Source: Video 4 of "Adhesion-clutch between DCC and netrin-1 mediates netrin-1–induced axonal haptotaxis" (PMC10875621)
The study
The authors culture embryonic mouse hippocampal neurons on surfaces coated with polylysine alone or with polylysine plus netrin-1, and test what the netrin-1 receptor DCC and the intracellular protein shootin1 do in axon growth, guidance and force production.

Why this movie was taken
It is part of the traction force measurements. Left panel, wild-type (WT) neuron; right panel, shootin1 knockout (KO) neuron; both two days in culture on netrin-1-coated soft polyacrylamide gel (about 270 Pa). Blue is EGFP, filling the axonal growth cone. The small dots are 200-nm fluorescent beads embedded in the gel; shifts from their unstrained positions report gel deformation. Beads appear yellow, red or green; the text does not explain these colours, but they are probably an overlay of current and unstrained positions. White lines, seen in the first frame, mark the growth cone boundaries. Confocal images every 3 s for 147 s; no clock or scale bar is visible in the frames shown.

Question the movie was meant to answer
Do beads under and around the growth cone move, and how do the WT and shootin1 KO panels compare?

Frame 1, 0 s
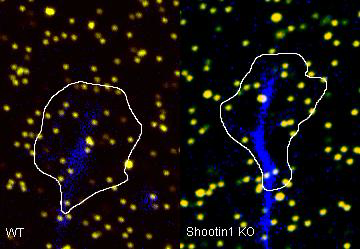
Each growth cone is the motile tip of a hippocampal axon, gripping netrin-1 fixed to a very soft gel. In growth cones generally, actin polymerises at the leading edge and flows rearward, driven by that polymerisation and by myosin II. Earlier work supports a clutch in which shootin1 links this flow, through cortactin, to adhesion receptors such as L1-CAM; here the study asks whether DCC, gripping netrin-1, is coupled in a similar way. An engaged clutch should drag the substrate rearward while the reaction favours advance; without shootin1, actin should slip and pull less. Beads in the gel report that pull.

Both growth cones are spread at the start, so losing shootin1 has not prevented this one from forming a growth cone. EGFP fills the thicker axon and central region, while the outlined periphery is nearly empty of signal, as expected of thin, actin-rich lamellipodia. The WT cone is broader and dimmer, but one cell per genotype, with unknown expression levels, says little about shape.

Most beads in both panels show their two presumed positions largely superimposed, giving no obvious large strain yet. Slight offsets in the KO panel also occur away from the cone, so they may reflect registration or focus. Traction must be judged from later movement beneath the cones relative to distant beads.

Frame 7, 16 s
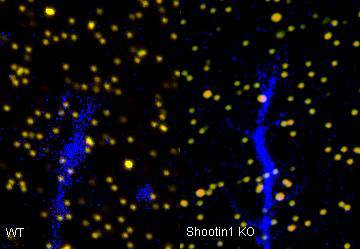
Neither growth cone has visibly changed its pull on the gel, but hardly any time has passed for it to do so. The opening image is held until about 14 s, so this interval contains only one real step of about 3 s. Actin features in hippocampal growth cones on L1-CAM flow rearward at about 4.5 micrometres per minute (PMC6080949), which would carry actin only about 0.2 micrometres in that step. Beads beneath both cones keep their places relative to distant beads, and most current and unstrained images still overlap. This says nothing yet about whether flow is coupled to netrin-1, and it does not separate WT from shootin1 KO. It gives a near-resting baseline for both panels.

EGFP shows more clearly in the WT central region and axon at the end of the interval. That is too fast for new protein synthesis, and a few seconds leave little time for cytoplasm to move in, so a focus or signal fluctuation is likely. Faint thin side extensions beside the KO axon may be filopodia, though they barely exceed noise. Bead tint and brightness shift even far from the KO cone, so they do not report traction.

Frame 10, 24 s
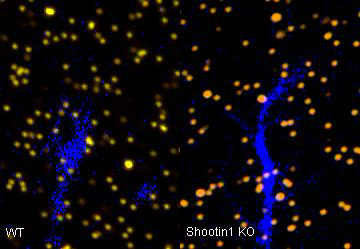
The shootin1 KO growth cone swings its leading end to one side, so losing shootin1 has not stopped it moving. The EGFP-filled tip leans over progressively across the interval, bending near the large bead, while the axon shaft behind stays in place. A lightly anchored tip could pivot this way as actin protrusion and microtubule bending shift to one flank; weak adhesion without shootin1 may contribute, but one cell cannot show that. Beads beneath the swinging tip keep their places relative to distant ones, so this movement did not visibly drag the gel. The KO beads' colour change is panel-wide, hence not traction.

The side extensions now persist as thin, straight processes from the KO axon, making filopodia more likely than noise.

In the WT cone, a bead at the edge of the central region and another under the axon show slight offsets between their presumed images, possibly local pull, though barely above flicker. Its EGFP dims and recovers within seconds, so the earlier brightening was probably focus or noise, not cytoplasm moving in.

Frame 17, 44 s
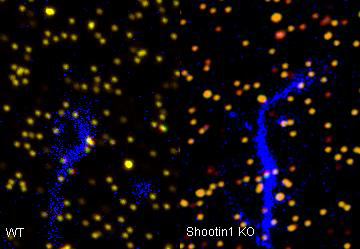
The WT growth cone now gives the first credible sign of pulling on the gel. Two beads at the rear of its EGFP-filled central region shift progressively from about 30 s, one of them by about a third of a bead's width at 44 s, while most distant beads stay overlapped. Both move the same way, sideways toward the middle of the outlined cone. Local strain that builds inward over seconds fits actin flow gripping netrin-1, probably through DCC and shootin1. In sensory-neuron growth cones, too, traction is strongest at the sides and points inward (PMC4624864). Offsets of the flank beads flicker from image to image, and one bead well outside the outline also steps toward the cone at 41 s while a closer bead stays put, so the evidence remains modest.

The WT cytoplasm also rearranges: the dense central mass thins and EGFP curves along one flank around a poorly filled area, perhaps as organelles and cytoplasm shift while actin remodels the cone.

The shootin1 KO tip wavers, then leans further sideways, so it remains motile. Beads beneath it stay largely superimposed. However, one bead under the KO shaft, at the base of the cone, moves forward by about a third of its width from 35 s, so this neuron may also strain the gel. Dim single-image beads appear across the KO panel, even far from the axon, suggesting focus drift rather than traction.

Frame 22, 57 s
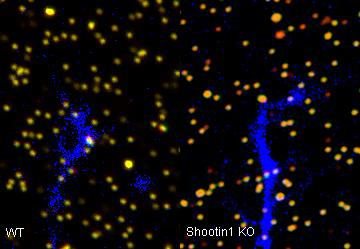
The shootin1 KO tip keeps reorganising without visibly hauling on the gel beneath it. Its EGFP-filled leading segment swings further sideways and draws in slightly. The stretch beyond the bend thins by about 49 s, and by 54-57 s cytoplasm is gathered in a small distal swelling joined to the shaft by a faint neck. Weakly held protrusions could collapse and let the tip pivot, with cytoplasm squeezed forward and back, though a shift out of focus could also thin the neck. Beads passed by the tip stay in place. The bead under the KO shaft holds its forward offset throughout, so the KO panel is not free of possible strain.

In the WT cone, the pull appears local and uneven. The clearest rear bead peaks at about two fifths of a bead's width near 46-52 s and then eases, its rear neighbour comes back toward overlap, and flank beads flicker. Clutch bonds letting go could allow this recoil. The bead outside the cone keeps the inward offset it gained at 41 s; it may report strain passed through the gel or another cell process, because a closer bead does not move.

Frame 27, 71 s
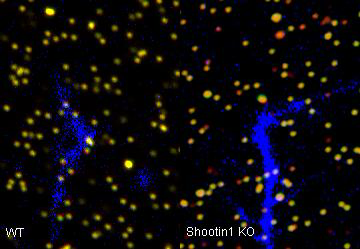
The shootin1 KO neuron now shows a small but sustained displacement while its tip still explores. From 63 s the large bead at the bend shifts back toward the shaft, then also sideways, by about a quarter of a bead's width by 71 s, several times the typical offset of distant beads. Some rearward pull therefore seems possible without shootin1, though one bead is thin evidence. A long, thin process appears ahead of the distal swelling between 60 and 63 s, then fades and changes angle by 71 s. Actin polymerisation could hardly build that length in 3 s, so an existing filopodium probably swung into focus. The swelling flattens into a strand while the shaft broadens at the bend, perhaps as cytoplasm drains back. Beads under this strand hold their places, and the offset bead under the shaft mostly returns.

The WT cone fills a tapering forward extension with EGFP, suggesting cytoplasm entering its leading side. Beads behind the central region stay mildly split. One beside the axon moves forward, toward the cone, from about 63 s, as expected if the shaft is under tension and drags its own grip points forward. The bead well outside the cone abruptly returns to near overlap at 71 s, which could be release or a non-traction change.

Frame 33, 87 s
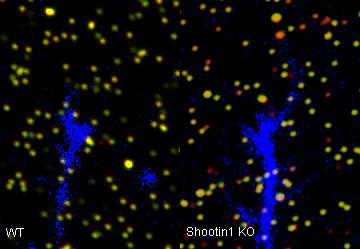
The shootin1 KO growth cone abandons its sideways probe and spreads a new front. Between 71 and 79 s the thin distal strand swings back toward the axon's line and fades, while cytoplasm collects at the former bend. From about 79 s EGFP pushes out on the opposite flank, making a broad, forked tip by 84-87 s. Actin probably protrudes there as the old strand loses support, so protrusion and steering persist without shootin1. Beads beside the new flank stay in place. The large bead ahead keeps its offset through 84 s; at 87 s the rearward part drops while the sideways part remains. Beside the shaft, a thin process extends toward a bead at 84-87 s and that bead shifts toward the process, as if a filopodium tugs it.

In the WT cone, cytoplasm refills the poorly filled area into a compact central mass, and the forward extension shortens. The rear bead that had moved most returns to overlap, as expected if clutch bonds release and the gel recoils. Pull appears elsewhere instead: a flank bead inside the outlined cone, beyond the EGFP, moves inward from about 74 s, and the bead beside the axon relaxes briefly and then shifts forward again. The grip therefore seems to change place rather than disappear. The bead outside the cone stays close to overlap.

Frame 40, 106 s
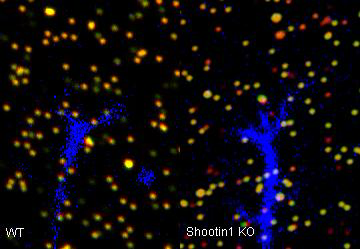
Both growth cones now split their leading edge into separate branches, so this behaviour does not require shootin1 in this cell. The WT cone first draws its cytoplasm into a tapering mass, then from about 95-98 s EGFP enters a long oblique branch and, by 106 s, a shorter opposing one. Actin probably built or already held these protrusions before cytoplasm filled them. The KO cone's broad front narrows into prongs as EGFP extends along one flank and thins between them.

From 95 s, WT beads across the whole panel change tint and gain similar edges, as a registration or intensity shift would produce. Against that shared shift, the flank bead beyond the EGFP remains displaced inward. A bead where the axon meets the cone's rear moves forward by about a third of its width from 90 to 106 s, its neighbour shifts sideways again, and one farther back along the shaft stays forward. This fits an axon under tension behind a contracting cone.

The KO neuron shows the largest single displacement so far. Beside a side process at its shaft, a bead is drawn toward the shaft from about 84 s, reaching most of a bead's width by 98 s. A second bead near the same process returns to overlap by about 101 s as its thin tip shortens, perhaps releasing a pull. The large bead ahead of the tip also shifts further rearward at 93-95 s. Gel pulling without shootin1 is therefore likely, at least beside the shaft.

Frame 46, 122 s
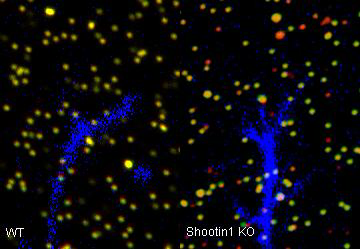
The WT growth cone favours one of its two branches. The oblique branch lengthens and fills with EGFP from about 112 s, while the shorter opposing branch fades and the central mass thins into a continuous band turning toward the favoured side. Probably actin and adhesion stabilise this branch, and microtubules and cytoplasm follow into it.

WT beads across the panel mostly return to overlap from 112-114 s, confirming that the widespread edges were not traction. The flank bead beyond the EGFP also relaxes by 122 s. Two beads where the axon meets the cone's rear stay displaced against this cleaner background: one points forward along the axon, the other sideways toward the favoured branch. That suggests tension between shaft and cone, passed to the gel at separate grip points. The bead farther back along the shaft lets go at about 117 s. Beads under the new branch itself stay close to overlap, so its advance causes no visible strain there.

The shootin1 KO cone keeps its fork: the sideways prong shortens and turns forward, and a faint process appears on the other side of the shaft from 114 s. The large bead ahead stays displaced back and sideways, while distant KO beads change tint without moving more, so the offset is local. The bead beside the first side process remains drawn toward the shaft. The KO neuron therefore still appears to strain the gel at a few points.

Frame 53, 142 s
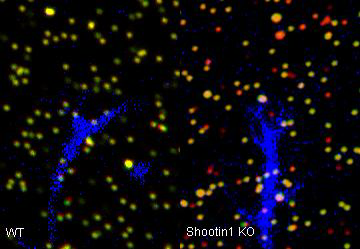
The WT growth cone consolidates around its fork. The oblique branch loses its broad, diffuse end and narrows to a shorter taper, while EGFP condenses at its base and a stub of the opposing branch reappears. The favoured branch persists but is not advancing, perhaps because its protrusion is retracting or cytoplasm is draining back.

Strain beside the WT axon spreads backward. The two beads at the cone's rear keep part of their offset. Farther back along the shaft, one bead moves forward again from about 131 s and another from 133 s, the second by about two thirds of a bead's width at 142 s. Both move toward the cone, as expected if the cone or shaft contracts against new grip points there. A flank bead also shifts inward from 133 s. The bead well outside the cone shifts toward it again from 131-136 s, so caution remains.

The shootin1 KO cone folds its sideways prong in by 131 s, and its tip becomes a ragged brush. EGFP reaches the large bead ahead, whose rearward offset is lost at 133 s while its sideways offset remains. Pull is clearest beside the shaft: the bead near the first side process stays drawn toward the shaft, and one near the newer process on the other side shifts rearward from 131 s. Coupling that needs no shootin1 could act through these side processes.

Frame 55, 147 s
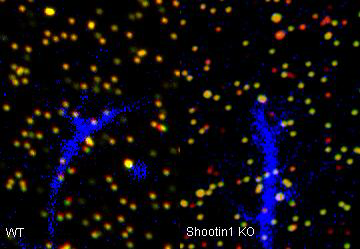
The shootin1 KO growth cone resolves its ragged tip into one main leading process: EGFP thins on one flank by 144 s, then fills the other as a tapering strand beneath the large bead by 147 s. Protrusion probably weakened on one side while cytoplasm entered the other, so choosing a direction does not require shootin1 here. Beside the shaft, the bead long drawn toward it returns close to overlap at 147 s, and the one near the newer process on the other side has partly moved back. Recoil within seconds, while both side processes remain, fits an elastic gel being let go.

The WT oblique branch regains a long, thin taper from 144 s; cytoplasm probably re-entered an existing protrusion. The opposing branch also refills. WT beads gain similar edges panel-wide at 147 s, which is not traction; beyond that shared shift, the two beads beside the shaft stay displaced forward.

Overall, both cones remain motile. By the last 30 s, beads inside the WT outline are offset about twice as far as distant WT beads on average, whereas beads inside the KO outline are offset no more than distant KO beads. Local strain under the cone is thus more convincing in WT, but the KO shaft also pulls, and one cell each cannot establish the difference.

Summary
A growth cone pulls on its substrate when actin flowing rearward is coupled to gripped netrin-1. The study asks whether DCC and shootin1 form that clutch; beads in the soft gel report the pull. The opening image is held until about 14 s, so the real recording runs from there to the end.

At the start both cones were spread and most bead images overlapped. From about 30 s, beads at the rear of the WT central region shifted toward the middle of the cone, then relaxed by 87 s. A flank bead moved inward between 74 and about 115 s. Beads along the WT axon moved forward, toward the cone: one on and off from 63 s, one at the cone's rear from 90 s, and one farther back by about two thirds of a bead's width at 142 s. Grip thus seemed to change place, with the axon under tension. WT cytoplasm filled a forward extension by 71 s, then an oblique branch that persisted from 95-98 to 147 s.

The shootin1 KO tip leaned sideways from 24 s, thinned into a side strand by 71 s, swung back and spread a new front by 87 s, forked by 106 s, and had one main leading process by 147 s. Cytoplasm was thus redirected in both cells. Most beads under the KO cone stayed in place, but a few moved for a minute or more.

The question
Yes, some beads move in both panels, and those under the cone move somewhat more in WT. Over the last 30 s, beads inside the WT outline were offset about twice as far on average as distant WT beads, whereas beads inside the KO outline were offset no more than distant KO beads. WT displacements point inward or forward along the axon, as a contracting cone would pull. The KO neuron is not silent: the large bead at its tip was displaced back and sideways from 63 to about 131 s, and a bead beside a side process of the shaft was drawn toward the shaft by most of its width from 98 to 142 s, as large as any WT movement. This is consistent with weaker, not absent, coupling under the cone without shootin1. A WT bead outside the cone also moved at 41-68 s and after 131 s, some beads close to moving ones stayed still, and WT edges spread panel-wide at 95-112 and 147 s, so confidence is limited. One cell per genotype cannot establish a difference in force.

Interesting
1. The shootin1 KO tip swept widely while its shaft stayed put, then formed a new front (24-87 s). Weak anchorage may let the tip pivot, leaving protrusion intact. I am confident of the movement, but not of its cause. Imaging F-actin and adhesions in many WT, KO and rescued cones, and measuring tip angle, would test it.

2. A bead beside a side process of the KO shaft was drawn toward the shaft from about 84 s and sprang back at 147 s, while a second bead near the same process was tugged at 84-95 s. Shaft filopodia might pull through another linker. The displacement is clear, but the EGFP does not show what pulled. Actin labelling with drift-corrected traction maps, before and after actin disruption, would test it.

3. An EGFP patch separate from the WT cone moved gradually toward the large bead between 14 and 147 s; that bead shifted only slightly, late on. The patch could be another neurite's tip, an axon fragment, or part of this neuron joined out of focus. The movement is fairly clear, but its identity is unknown. Membrane labelling, z-stacks and a wider field would show whether it is connected.

